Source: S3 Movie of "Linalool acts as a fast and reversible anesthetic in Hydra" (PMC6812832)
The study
The authors expose living Hydra polyps, small freshwater cnidarians, to linalool, a plant-derived alcohol, and test its effects on the animals' behaviour and health and on tissue manipulation and live imaging.

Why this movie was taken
It is part of the low-magnification, single-channel imaging tests. Two intact, unconstrained Hydra vulgaris (AEP-derived transgenic line) are shown side by side, each free in a drop of liquid on a coverslip. Left: Hydra medium (HM, control). Right: after at least 10 min in 1 mM linalool (LL); the "1mM LL" label is printed near the middle of the frame but refers to the right panel. Both express the calcium sensor GCaMP6s in the interstitial cell lineage, which includes the neurons; it is brighter when calcium rises. GFP channel shown in grey, 4x objective, 50 ms exposure, one image every 100 ms for about 10 s; playback at 10 fps is about real time. Scale bar 100 µm according to the caption.

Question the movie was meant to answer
How do the position and body shape of an unconstrained animal behave during a short recording in each of the two conditions?

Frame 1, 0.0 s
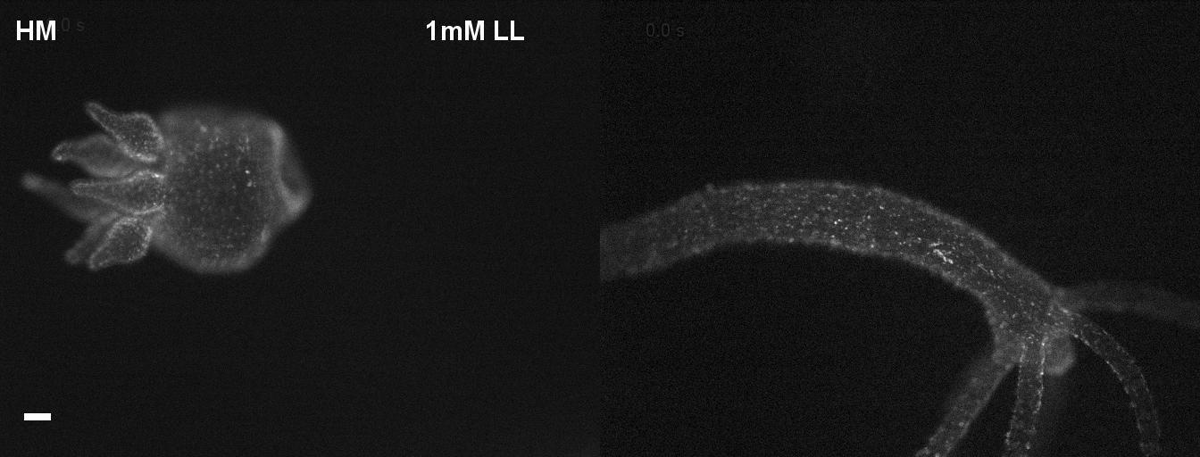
A Hydra polyp is a two-layered epithelial tube with a tentacle-ringed mouth at one end and an adhesive foot at the other. Its epithelial cells are also its muscle: ectodermal cells carry lengthwise myonemes that shorten the body, while endodermal cells carry circular ones that narrow and lengthen it. A diffuse nerve net coordinates them, and known contraction-burst neurons drive bouts of whole-body shortening. GCaMP6s marks the interstitial lineage, so the scattered puncta in column and tentacles should include neurons, but also precursors and nematocytes. One frame cannot separate high calcium from dense or strongly expressing cells.

The control polyp is contracted: its column is a squat barrel, puckered at the end away from the head, and its tentacles are short, thick-based cones. Lengthwise muscle has evidently shortened both, perhaps in a spontaneous burst or in response to handling or blue excitation light. The linalool-treated polyp is relaxed and extended, with a long, gently curved column and slender tentacles, both running out of the field.

A single posture cannot show a drug effect, since untreated Hydra alternate between these shapes. The test is whether each animal now moves or changes shape, and if linalool quiets movement, whether it acts on nerves, muscle or both remains open.

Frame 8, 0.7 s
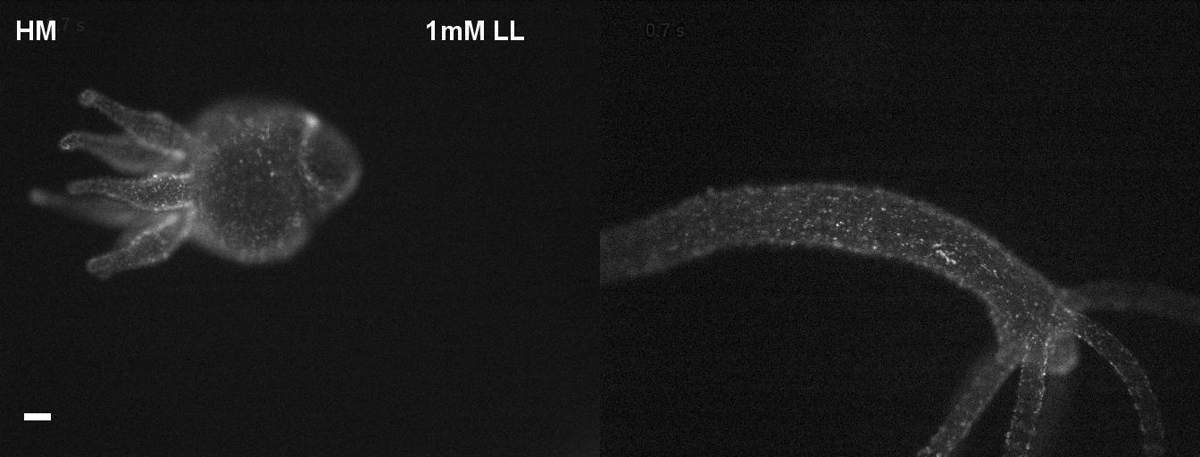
The control polyp is moving and changing shape within a second, while the linalool-treated one holds still. In the control, the tentacles become longer and slimmer, and the puckered end away from the head swells into a dome set off by a crease. This suggests lengthwise muscle is letting go after the contraction, so that the folded lower column opens out. Hydra usually re-extend more slowly, so part of the apparent lengthening is probably the free animal tilting. The change is gradual at first. Then the whole body shifts footward in the last tenth of a second while the tentacle tips lag, stretching the tentacles further, whether by active movement or a push from the fluid.

The bright spot on the crease probably reflects folded tissue seen edge-on rather than a calcium rise.

The treated polyp keeps its curve, tentacle positions and pattern of GCaMP6s puncta almost exactly. That fits suppressed movement, but resting untreated Hydra can also stay still this long.

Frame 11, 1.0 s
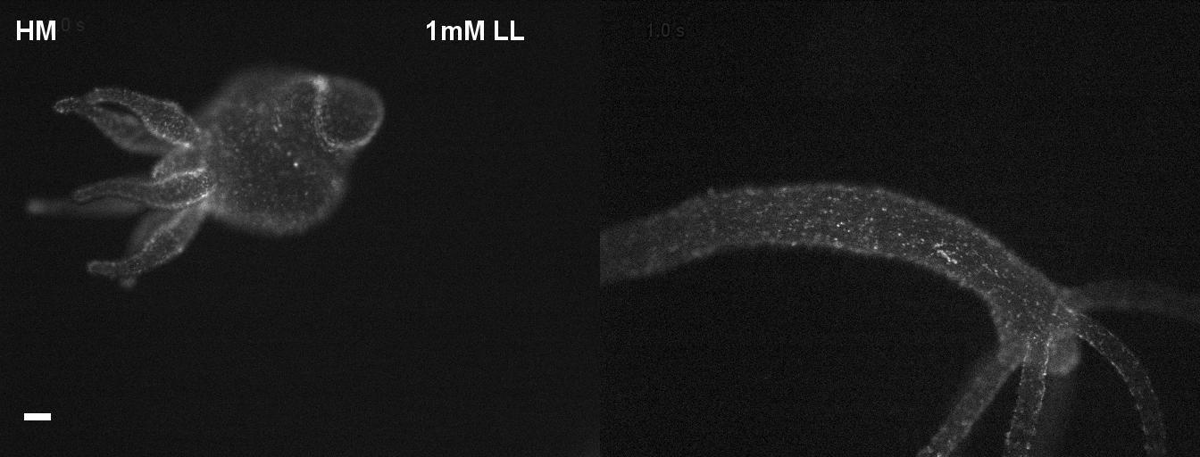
The control polyp is now swinging its whole body sideways and then footward, faster than its muscle is reshaping it. The column jumps sideways within the first tenth of a second and then slides footward more gradually, travelling roughly 100 µm or more in all while staying squat. Several tentacle tips lag, so their bases are pulled away from them. One tentacle next to the head arches over, and another tentacle base comes into view between its neighbours, which points to the animal rolling or tilting. Uneven contraction of lengthwise muscle could produce this, but drift of an unattached animal in its drop probably contributes.

One punctum in the column sharpens and brightens. It could be a calcium rise in a single cell, but the roll may simply have brought it into focus.

The linalool-treated polyp keeps its posture, and the elongated bright cluster near its head persists without flashing, so stable expression or clustered cells explain it better than a brief calcium transient.

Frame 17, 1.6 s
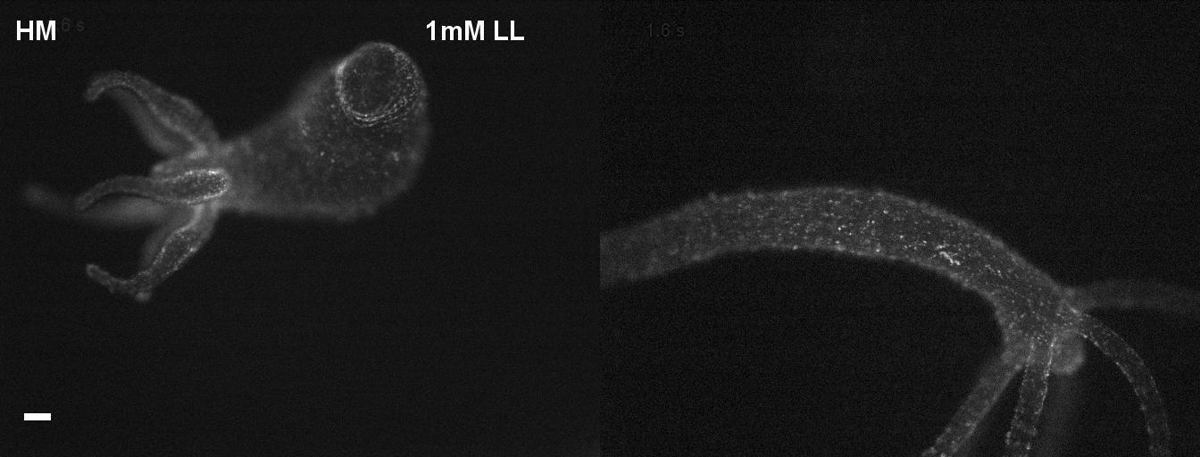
The control polyp now lengthens as well as swings. Its foot end travels roughly 150 µm while the head moves much less, and the column below the tentacles tapers, turning the squat barrel into a pear. Relaxing lengthwise myonemes, perhaps helped by circular endodermal ones squeezing the upper column, could do this by pushing the fluid in the gut cavity footward. Tilt must contribute, because the upper column blurs while the dome at the foot end sharpens into a nearly round face, probably the lower column and foot seen almost end-on. Concentric rows of GCaMP6s puncta appear around this rim, suggesting cells lined up along circular folds that have not fully opened.

The bright column punctum fades by about 1.2 s as the tissue around it blurs, which favours a focus change over a calcium rise, though a brief transient cannot be excluded.

The linalool-treated polyp keeps its curve and its pattern of puncta. Its head has crept only about 30 µm since the start, at a steady pace and with no jump, too little so far to call contraction or extension.

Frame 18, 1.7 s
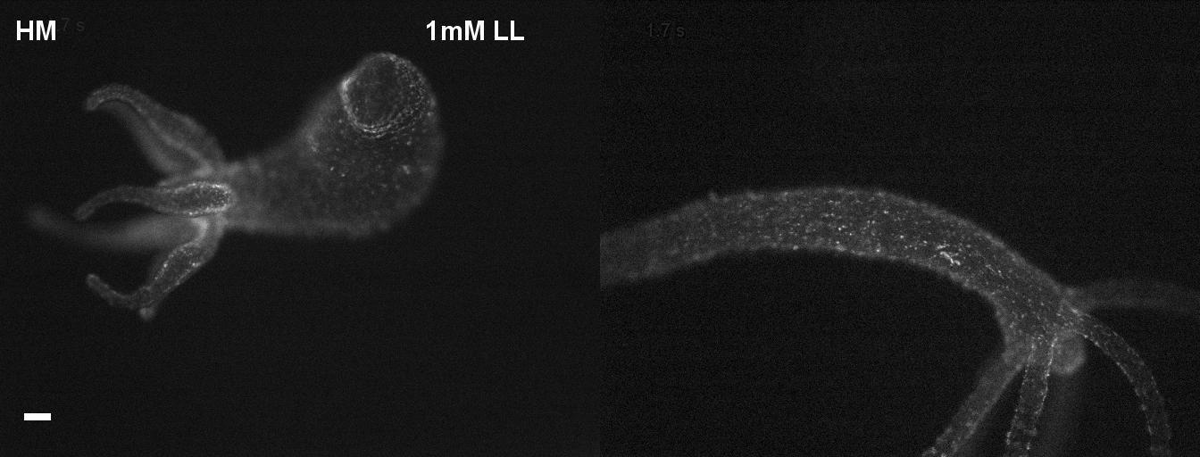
The control polyp is now carried sideways almost as a unit, with only slight reshaping. Head, tentacles and column all shift roughly 40–60 µm across the body axis in a tenth of a second. Unlike earlier, the tentacle tips share this sideways shift, which points to the unattached animal drifting or pivoting in its drop more than to local muscle contraction. The foot end also moves slightly farther from the head, and the upper column stays narrow, so some extension by relaxing lengthwise muscle may continue. The round face at the foot end now sits inside the column's outline, where before it touched the edge. The body is therefore probably still tilting or rolling, and the apparent lengthening is partly geometric.

GCaMP6s puncta in the tentacle bases and column move with the tissue and show no clear flash, so no calcium event can be tied to this shift.

The linalool-treated polyp does not visibly change.

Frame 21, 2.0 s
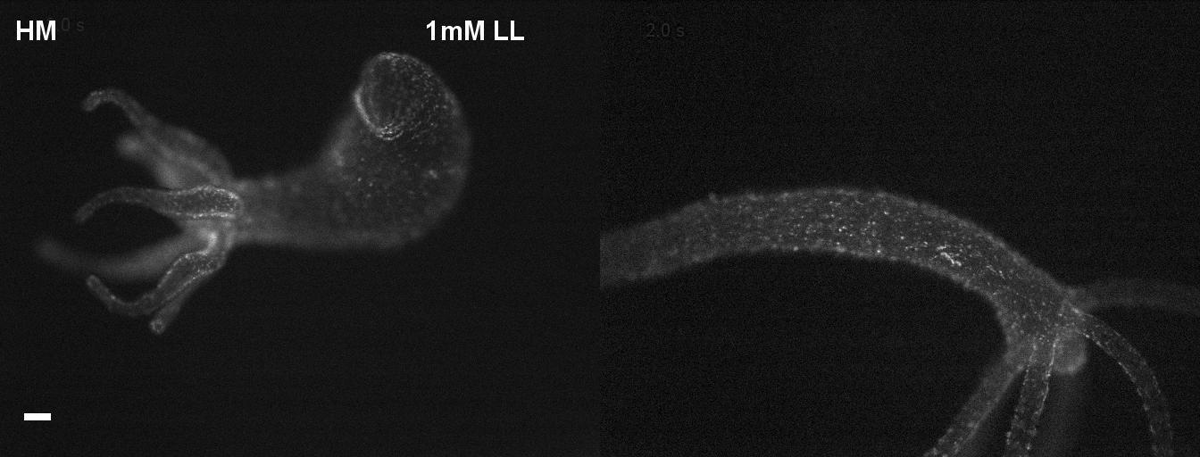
The control polyp is extending and bending, so its column turns from a pear into a curved hook. Its outer flank moves roughly 100 µm away from the tentacles in 0.3 s while the head follows by only about half that, and the upper column lengthens steadily. The round face at the foot end travels less than the flank and narrows, as expected if the lower column is turning over. Lengthwise myonemes relaxing more on the outer side than the inner could do this, with gut fluid filling the lower column, although continued tilt also changes the outline.

Most tentacle tips stay nearly in place as their bases are drawn footward, so the tentacles lengthen passively or by relaxing. Simple drift therefore explains this interval less well than the last. Beside the head, a tentacle tip emerges from behind its neighbour in the last tenth of a second, which shows the two moving separately.

GCaMP6s puncta show no clear flash, and the linalool-treated polyp remains still.

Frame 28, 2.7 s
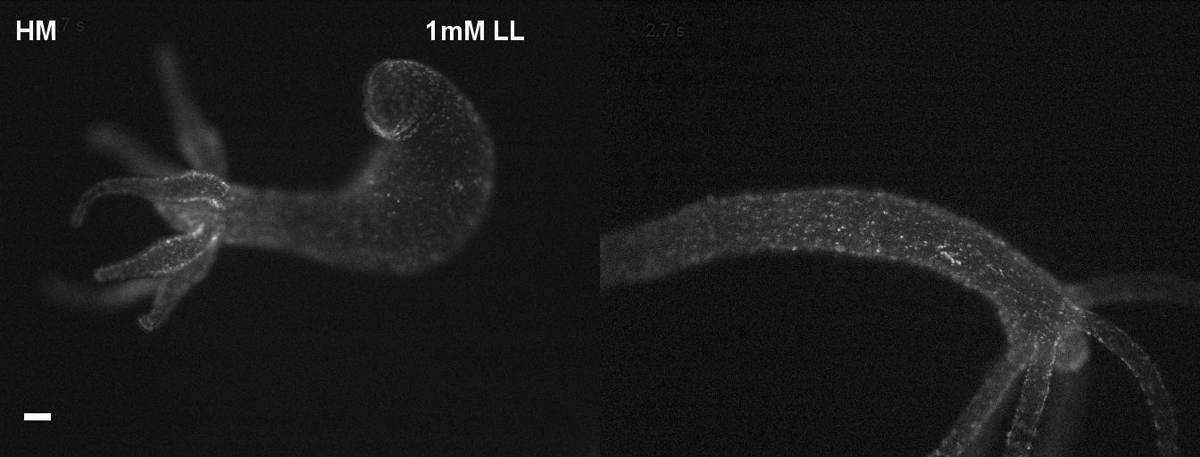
The control polyp moves one tentacle independently of its body, the clearest local movement so far. Until about 2.4 s its head stays almost fixed while the outer flank advances roughly 90 µm and the upper column lengthens, which fits continued relaxation of lengthwise muscle, with tilt contributing. Then a hook-tipped tentacle straightens, separates from its neighbour and swings outward, its tip travelling over 200 µm in about 0.2 s. Lengthwise muscle shortening on one side of its base could drive this, but the sudden unhooking could also be recoil after a stretched or stuck tip came free.

In the last tenth of a second the whole body shifts roughly 40 µm sideways and the head also slides toward the tentacles. A tentacle on the opposite side becomes shorter and straighter, suggesting contraction, although foreshortening is possible.

Flank puncta sharpen with that shift, so focus explains them better than a calcium rise. The linalool-treated polyp remains still, tentacles included.

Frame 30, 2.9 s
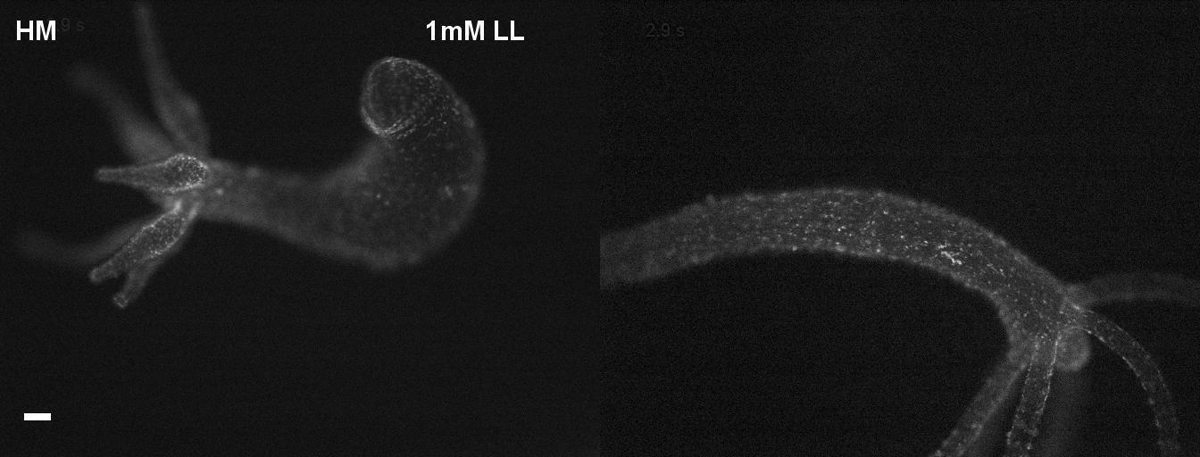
The control polyp abruptly shortens one tentacle while its head end swings away from the foot. The long, arched tentacle straightens and loses roughly a third of its visible length within 0.1 s, then holds. The two tentacles below it keep nearly their length, so tilt of the whole crown explains this poorly. Its lengthwise myonemes probably contracted. The change is very fast, however, so elastic recoil of a stretched tip or local foreshortening could contribute. GCaMP6s puncta look denser at its rounded base, as packing or an altered viewing angle would produce; no separate calcium flash is evident.

The head moves about 60 µm in the first 0.1 s, then more slowly, while the round foot face barely moves. The column therefore pivots and opens away from the foot, consistent with continuing extension. The upper column also blurs, suggesting tilt in depth.

The linalool-treated polyp shows no detectable bending, tentacle movement or GCaMP6s change.

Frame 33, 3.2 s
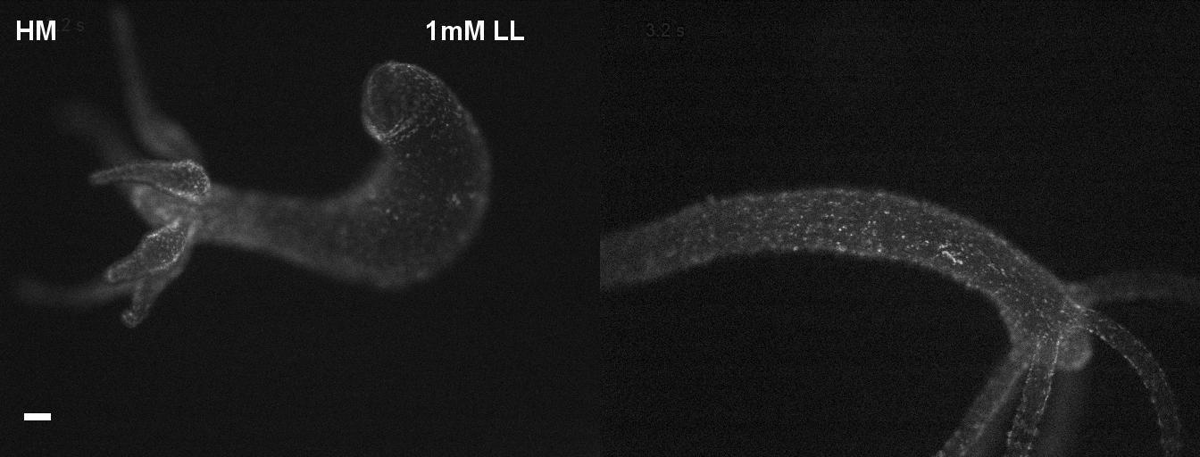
The control polyp is still lengthening its hooked column, but most of the movement comes as one quick jerk of the head end. For 0.2 s the crown is nearly still while the outer flank creeps outward. Then the head shifts about 50 µm sideways in 0.1 s, and the flank follows while the foot end barely moves. This stop-and-go pattern fits gradual extension with tentacles that briefly hold and then slip, though a twitch of lengthwise muscle or a push from the fluid is also possible.

The crown probably rolls too: tentacle bases spread apart and rounded tissue appears between them, perhaps the mouth cone or a hidden tentacle base. One lower tentacle looks shorter while its neighbour keeps most of its length, so local contraction may add to foreshortening. The tentacle that shortened earlier is slightly longer again, consistent with relaxation or tilt.

Head-end GCaMP6s puncta blur without flashing. The linalool-treated polyp remains still.

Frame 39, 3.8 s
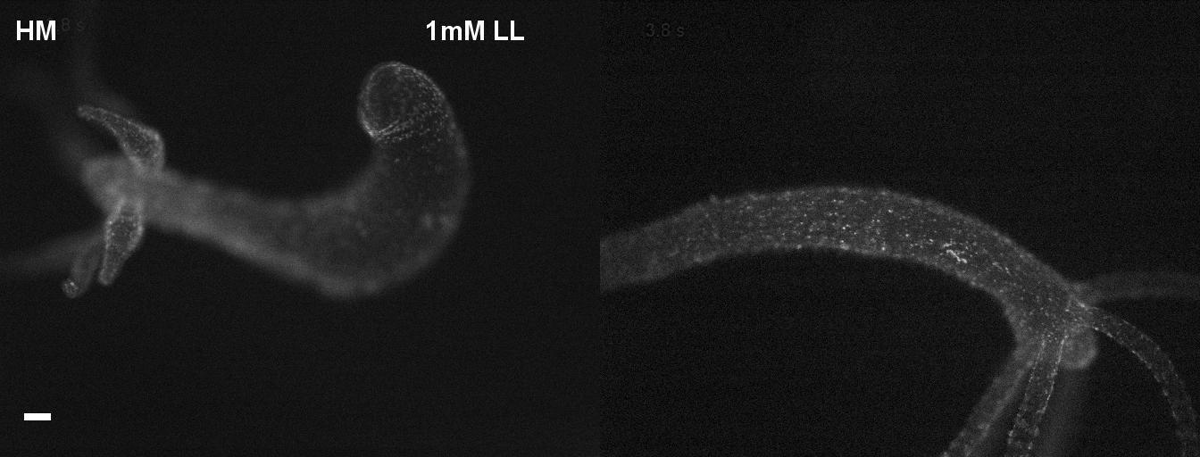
The control polyp is extending head-first, and its tentacles are swept back as the crown advances. The crown is nearly still until about 3.4 s, then moves roughly 170 µm away from the foot by 3.8 s. The outer flank follows by less than half that and the foot end barely shifts, so the upper column lengthens while the lower column slims. Relaxing lengthwise muscle with circular muscle squeezing could do this, though the blurred head shows tilt in depth.

One tentacle arches into a hook while its tip stays put and its base moves in, as if a held tip made it buckle. It then shortens by about a third in 0.1 s and swings outward, supporting the earlier hold-and-slip idea; contraction may add to the release. Tentacles on the other side also fold footward, as drag would produce, although active spreading is possible.

GCaMP6s puncta show no sustained flash. The linalool-treated polyp holds its posture while its head keeps creeping, by about 20 µm here.

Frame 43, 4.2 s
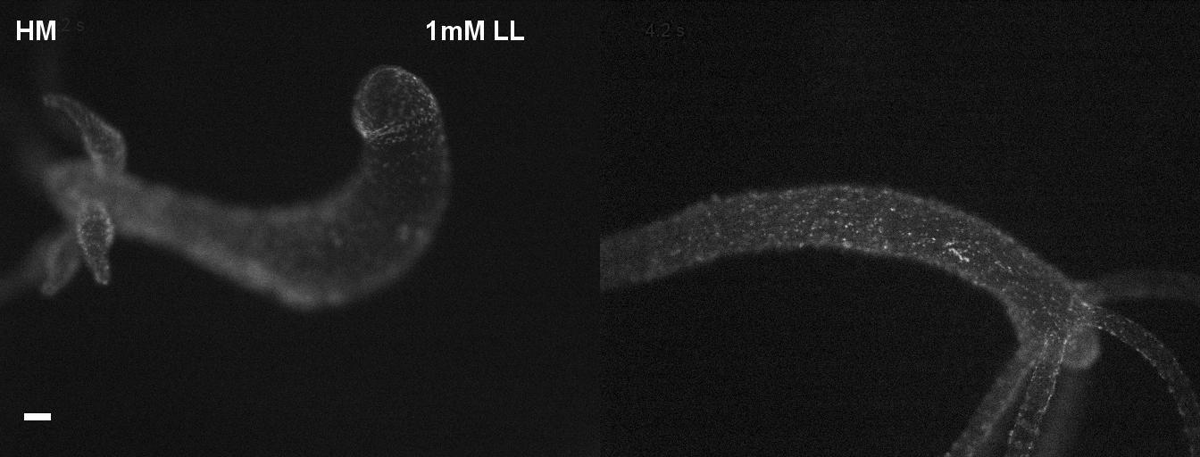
The control polyp keeps reaching head-first, but more smoothly than before. Its crown moves roughly 140 µm away from the foot in fairly even steps, without the earlier stops and jerks, while the bend follows by about half that and the foot end shifts only about 20 µm. The column therefore keeps lengthening and its hook opens, as lengthwise myonemes relaxing while circular ones squeeze fluid along the gut could produce. The head remains blurred, so tilt could still contribute.

The arched tentacle now travels with the crown at nearly constant length, as if its tip is no longer held. On the opposite side, one tentacle's tip stays almost in place while its base moves on, swinging it more nearly perpendicular to the column. Drag or a brief hold explains that without active bending. Both tentacles stay short and thick-based, so tentacle muscle probably remains partly contracted while the column relaxes.

The GCaMP6s puncta lining the foot-end crease persist without flashing, and the linalool-treated polyp remains still.

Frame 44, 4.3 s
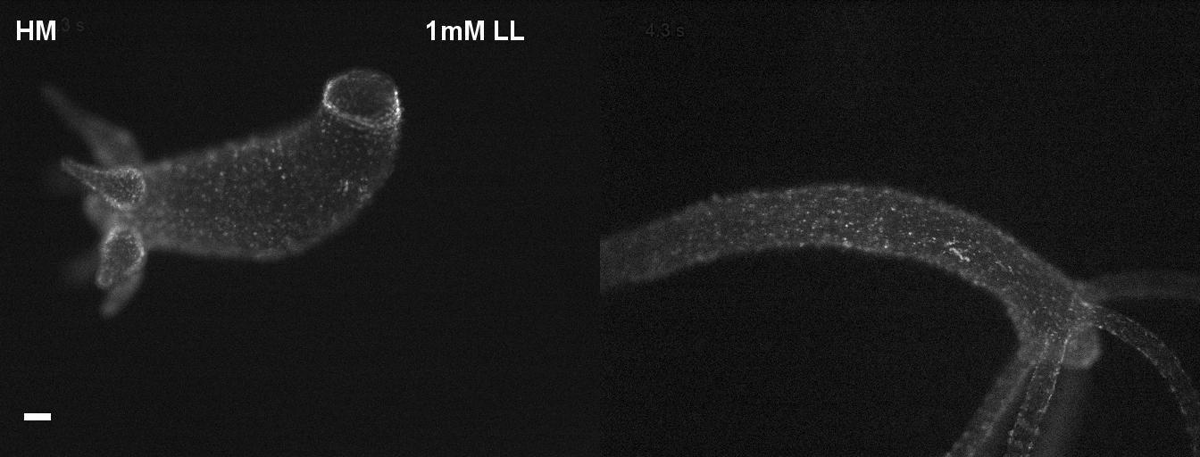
The control polyp abruptly reverses its extension with a whole-body contraction. In 0.1 s the crown moves about 170 µm footward, the foot end is drawn roughly 130 µm headward, the column loses about a quarter of its length, and its slim upper half widens by about 60%. Long tentacles that ran out of the field are pulled back into it as well. Ectodermal lengthwise myonemes shortening against a roughly constant volume of gut fluid would pull both ends in and widen the tube. Foreshortening explains this poorly: the column is now sharper along most of its length, so it probably lies flatter, which should make it look longer. The body also rolls, turning the round foot face into an open-looking rim. Known spontaneous contractions likewise combine sudden shortening with rotation about the axis (PMC10396340).

The GCaMP6s rim at the foot brightens sharply, by about 80% in its brightest cells. In other work, a ring of neurons in the lower column flashes with each contraction pulse (PMC8324302), so a calcium rise there is plausible. However, the rim has also turned and packed together, and the light from the whole animal does not rise, so refocusing and crowding cannot be excluded. They could also explain the many column puncta that appear at once.

The linalool-treated polyp remains still.

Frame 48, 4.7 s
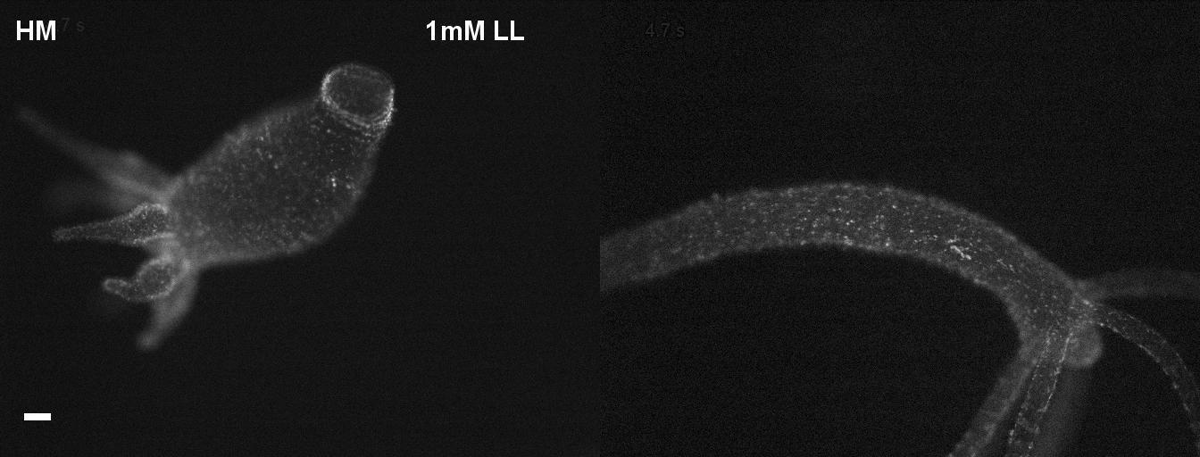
The control polyp's column keeps shortening and straightens from a curved tube toward a squat barrel. Its crown moves about 140 µm, footward and across the axis, slowly until 4.5 s and fastest in the next 0.1 s, while the foot end shifts less than 20 µm. Measured along its curve the column loses about another fifth of its length, and its middle swells by about a tenth. That is close to what lengthwise myonemes shortening around a fixed volume of gut fluid would produce, so most of this shortening is probably real. The stacked rows of puncta below the foot rim become more distinct, consistent with tissue folding.

The tentacles, drawn in with the column at 4.3 s, now do the opposite: one looks about a third longer and swings through roughly 250 µm at its tip, while a neighbour's curled tip unfolds outward. Tentacle muscle may be relaxing ahead of the column, although turning flatter to view would also lengthen them.

The GCaMP6s rim at the foot fades by about a fifth over this interval while nearby column puncta stay sharp and even brighten. A brief calcium rise dying away after the contraction would look like this, although a slight turn of the rim could also dim it. The linalool-treated polyp remains still.

